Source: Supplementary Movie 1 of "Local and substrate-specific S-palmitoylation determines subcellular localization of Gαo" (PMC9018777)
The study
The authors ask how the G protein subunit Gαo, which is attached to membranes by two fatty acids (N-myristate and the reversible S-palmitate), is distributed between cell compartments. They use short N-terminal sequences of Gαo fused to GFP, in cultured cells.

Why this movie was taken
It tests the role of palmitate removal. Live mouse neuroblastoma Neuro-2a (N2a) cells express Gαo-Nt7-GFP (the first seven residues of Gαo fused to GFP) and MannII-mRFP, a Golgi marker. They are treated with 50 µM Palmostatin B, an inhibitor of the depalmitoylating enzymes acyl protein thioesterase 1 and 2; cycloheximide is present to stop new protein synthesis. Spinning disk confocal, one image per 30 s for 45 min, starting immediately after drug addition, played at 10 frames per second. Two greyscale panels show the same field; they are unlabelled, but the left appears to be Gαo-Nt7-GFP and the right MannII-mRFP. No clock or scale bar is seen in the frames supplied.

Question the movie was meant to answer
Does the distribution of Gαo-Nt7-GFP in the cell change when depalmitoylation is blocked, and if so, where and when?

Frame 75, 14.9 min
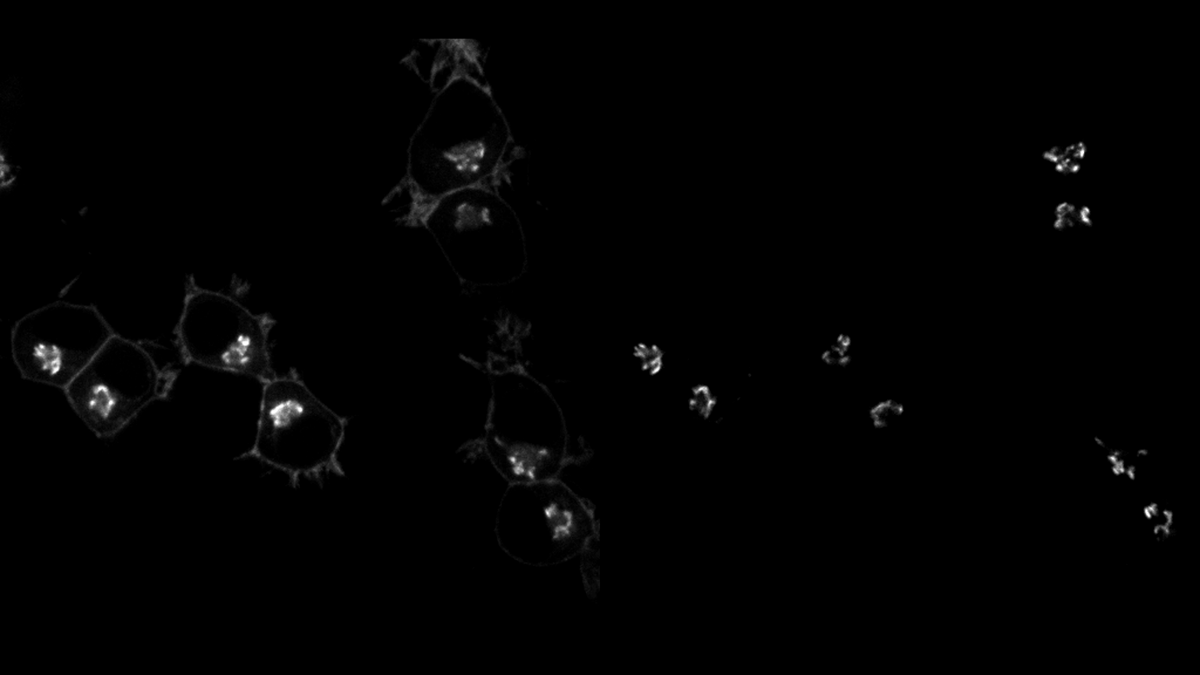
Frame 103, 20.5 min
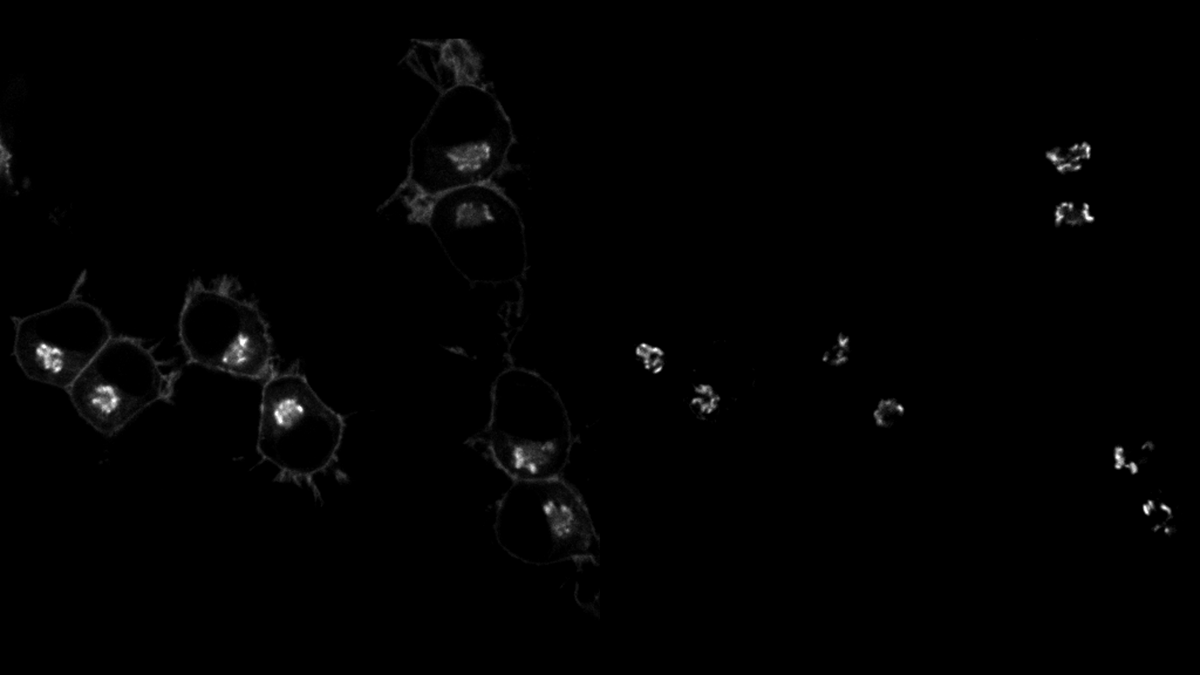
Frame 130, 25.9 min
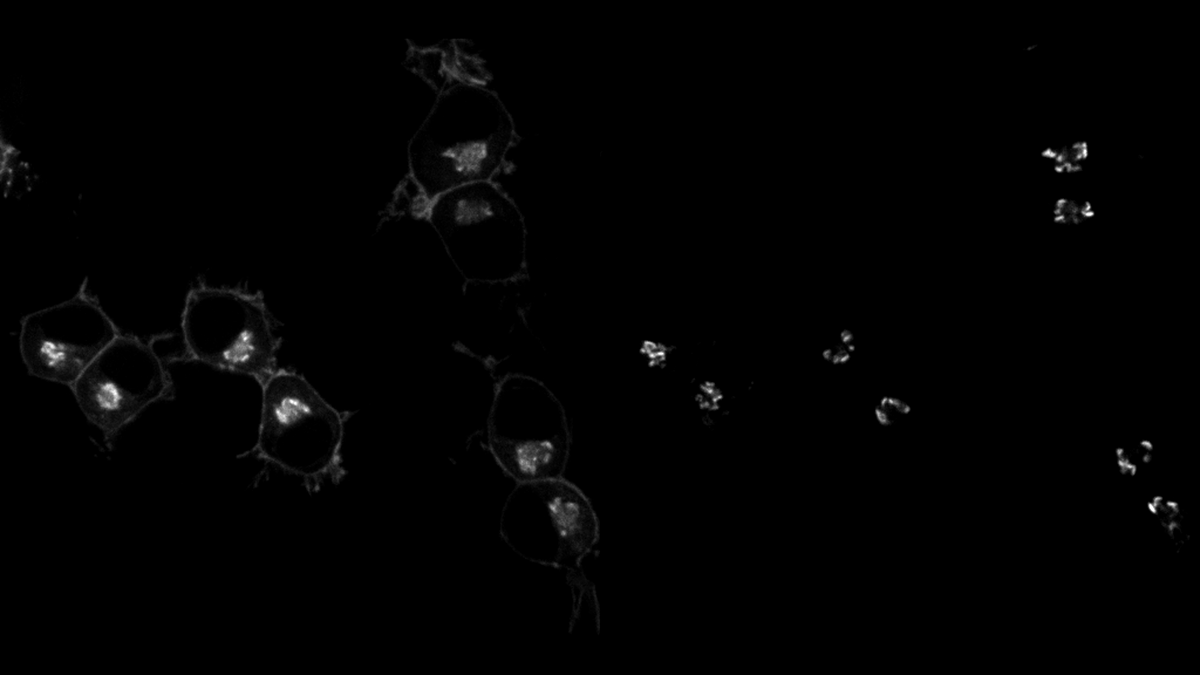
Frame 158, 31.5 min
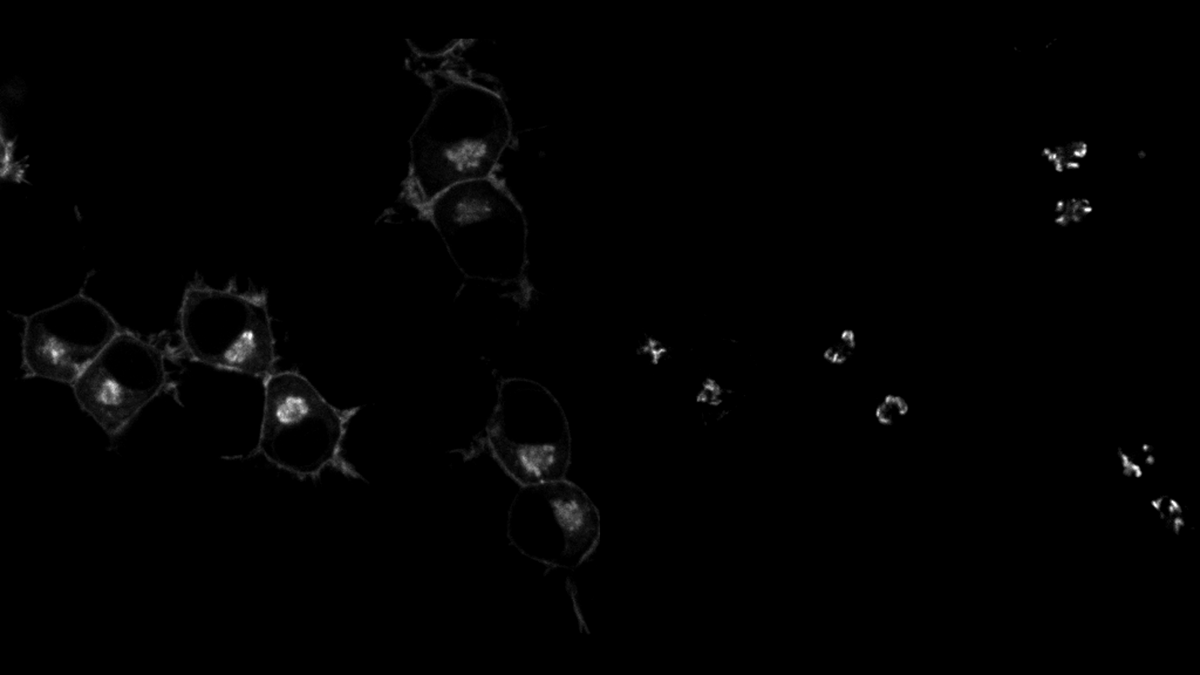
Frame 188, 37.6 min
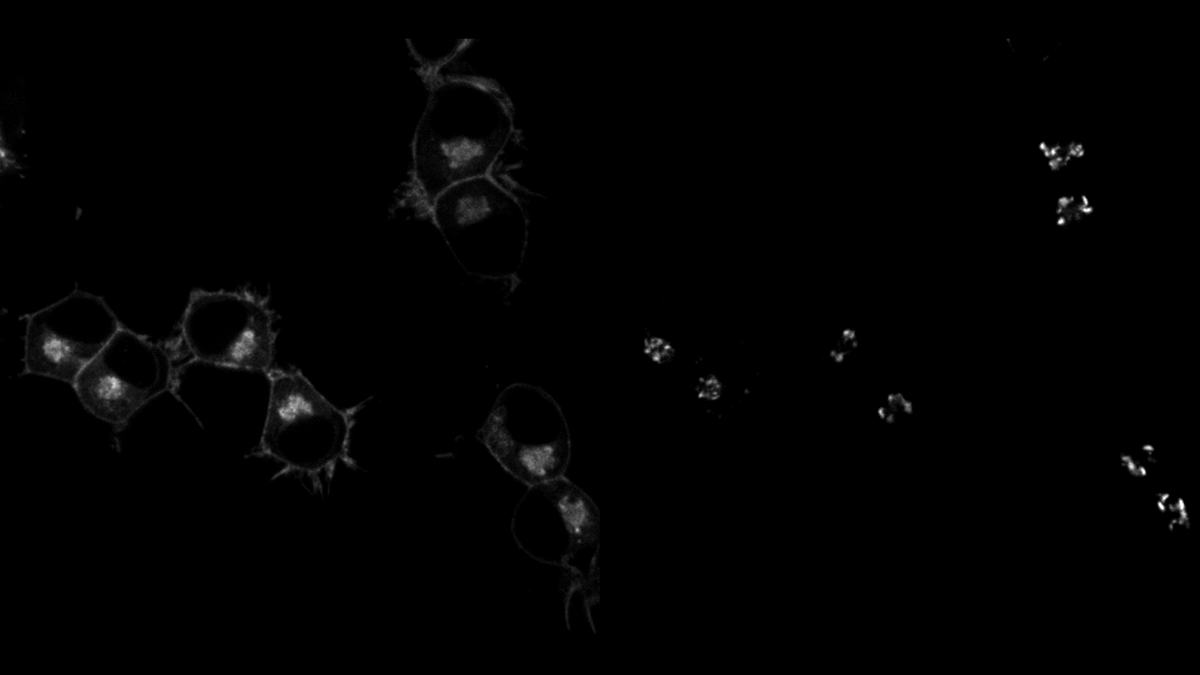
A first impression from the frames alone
Gαo-Nt7-GFP fills the centre of the Golgi ring and becomes a soft patch that MannII-mRFP does not share. Seen: early reporter follows the MannII-mRFP ribbons. From about 15-20 min it fills the space inside marker arcs and rings, and ends as a grainy patch wider than the marker, which stays in crisp pieces. Established: trans-Golgi and recycling endosomal membranes often cluster inside a Golgi ring around the centrosome, and some dually lipidated proteins occupy them. Inference: blocking depalmitoylation may move the peptide from cisternae into a pericentriolar post-Golgi compartment, so a coarse 'Golgi region' measurement would underestimate the loss from cisternae.

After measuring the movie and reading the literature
Gαo peptide leaves Golgi ribbon, fills ring centre
When the enzymes that remove palmitate are inhibited, a fluorescent Gαo peptide in all eight cells first brightens on the Golgi ribbon, then partly leaves it and fills the space the ribbon encloses, but it spreads through the nearby cytoplasm by a similar factor, so this need not mean one special destination.

Two tests the mechanism needs could not be run or went against it. No trans-Golgi, endosomal or ER marker was imaged with the drug. And if the peptide were captured specifically at the ring centre, centre signal should outgrow cytoplasmic signal; it did so in only 2 of 8 cells.

The observation itself is sound. Gαo-Nt7-GFP starts on the same Golgi ribbons as MannII-mRFP. After Palmostatin B it fills the space the ribbon encloses while the marker remains in discrete pieces. GFP in the gap relative to the ribbon rises from 0.39 to 0.86, in 8 of 8 cells; the marker's ratio stays at 0.09. Correlation falls from 0.93 to 0.31 in 8 of 8, departing at about 14-20 min. Removing ribbon halo or shifting channels does not change this.

The change has two phases in 8 of 8 cells: ribbon GFP peaks at 11-19.5 min, then falls below its start, while gap GFP rises to a plateau near 30 min. Cytoplasm outside the Golgi rises too, by a similar fold though a smaller amount. 'Fills the centre' is therefore firm; 'moves to a pericentriolar compartment' is not.

In Movie 2 the MGNC variant already fills the ring centre at the start. Treated Gαo-Nt7 only approaches that pattern: 2 of 8 cells end with gap as bright as ribbon, against 7 of 8. Movie 3 shows the measure detecting arrival on the ribbon. DMSO cells appear only as stills and a flat graph.

The paper plots the falling correlation and says the signal 'diffused over the surrounding area'; reviewers were told 'blurry'. I did not find the centre filling or early ribbon rise described. Its stills of full-length Gαo after the drug look hazy through the cytoplasm. Phosphatidylserine-sensor membrane does lie between Golgi ribbons in untreated cells, so an endosomal contribution remains possible.

The nearest outside result is Fyn under palmostatin-M: Golgi accumulation, then dilution to all endomembranes (PMC5524651). I take general equilibration, most visible where membranes crowd inside the Golgi ring, as the best explanation, inferred at about 0.65. What is left as new is a sharper description and timing for Gαo-Nt7 in one field of eight cells. Rab11, TGN46, Lact-C2 and ER markers with z-stacks during treatment would decide.

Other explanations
1. Specific capture by the pericentriolar recycling-endosome/TGN compartment (0.2). For: phosphatidylserine-sensor-positive membrane lies between Golgi ribbons in untreated N2a cells and MGNC-Nt7 matches it; larger absolute gain in gap. Against: gap/cytoplasm rose in only 2/8 and ended lower on average; resemblance to MGNC is partial (2/8 vs 7/8 with gap at or above ribbon; Pearson 0.31 vs -0.14).
2. Trans-cisternae lacking MannII (0.1). Cannot be excluded without a trans marker; but signal 6-11 px from the marker equals the ribbon.
3. Neighbouring-plane blur or focus drift (<0.05). mRFP gap/ribbon fixed at 0.09; halo-corrected gap still rises in 8/8. No z-stack, so the direct test cannot be run.
4. Golgi disassembly (0.05). Marker core area 310 to 234 px and hull 589 to 526 px do shrink, and mRFP contrast falls slightly in 2/8, but the marker does not fill the gap.
5. Bleaching, time or cycloheximide (<0.05). Pretreated DMSO cells show no loss; PM-ridge signal 33.9 to 36.0. mRFP ribbon intensity ranges x0.69-1.47 per cell, so single-channel absolute values are less safe than ratios.
6. Off-target enzymes: Palmostatin B also inhibits ABHD17s and lipases (PMC4755737); this changes the cause, not the observation.

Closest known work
PMC9018777 (source; passages and figures opened): same loss of correlation with DMSO control; destination not identified.
PMC5524651 (passages opened), nearest outside paper: Fyn with palmostatin-M in HeLa shows initial Golgi accumulation, then dilution by equilibration to all endomembranes. Same two phases and class of drug. Left as new: that Gαo-Nt7 in N2a cells does this too, with the ring centre as the brightest non-ribbon site and measured timing.
PMC4755737 (passages opened): Palmostatin B inhibits ABHD17s; no Gαo.
PMC2994833 (abstract opening only): APT2 deacylates GAP-43.
PMC8740049 and PMC11853475 (search text only): phosphatidylserine-rich recycling endosomes; recycling compartment around the centrosome.
Rocks 2010 is cited there; not read.

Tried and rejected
Preferential capture tested with gap/cytoplasm: rises in 2/8, so my earlier leaning was lowered. Full convergence on MGNC rejected: 2/8 vs 7/8. 'Coarse measure underestimates loss' holds for the mean of a region mean only (per cell x0.82-1.27) and does not apply to the paper's Pearson analysis. Channel shift ±3 px does not rescue correlation. Whole-frame registration failed at some Movie 2 times because PM dominates; its zero offset rests on the other times. Absolute GFP is not used as proof of influx: total GFP changed by about 15% (Movie 1) and 28% (Movie 2). Not runnable: z-stack test, organelle markers, DMSO movie.

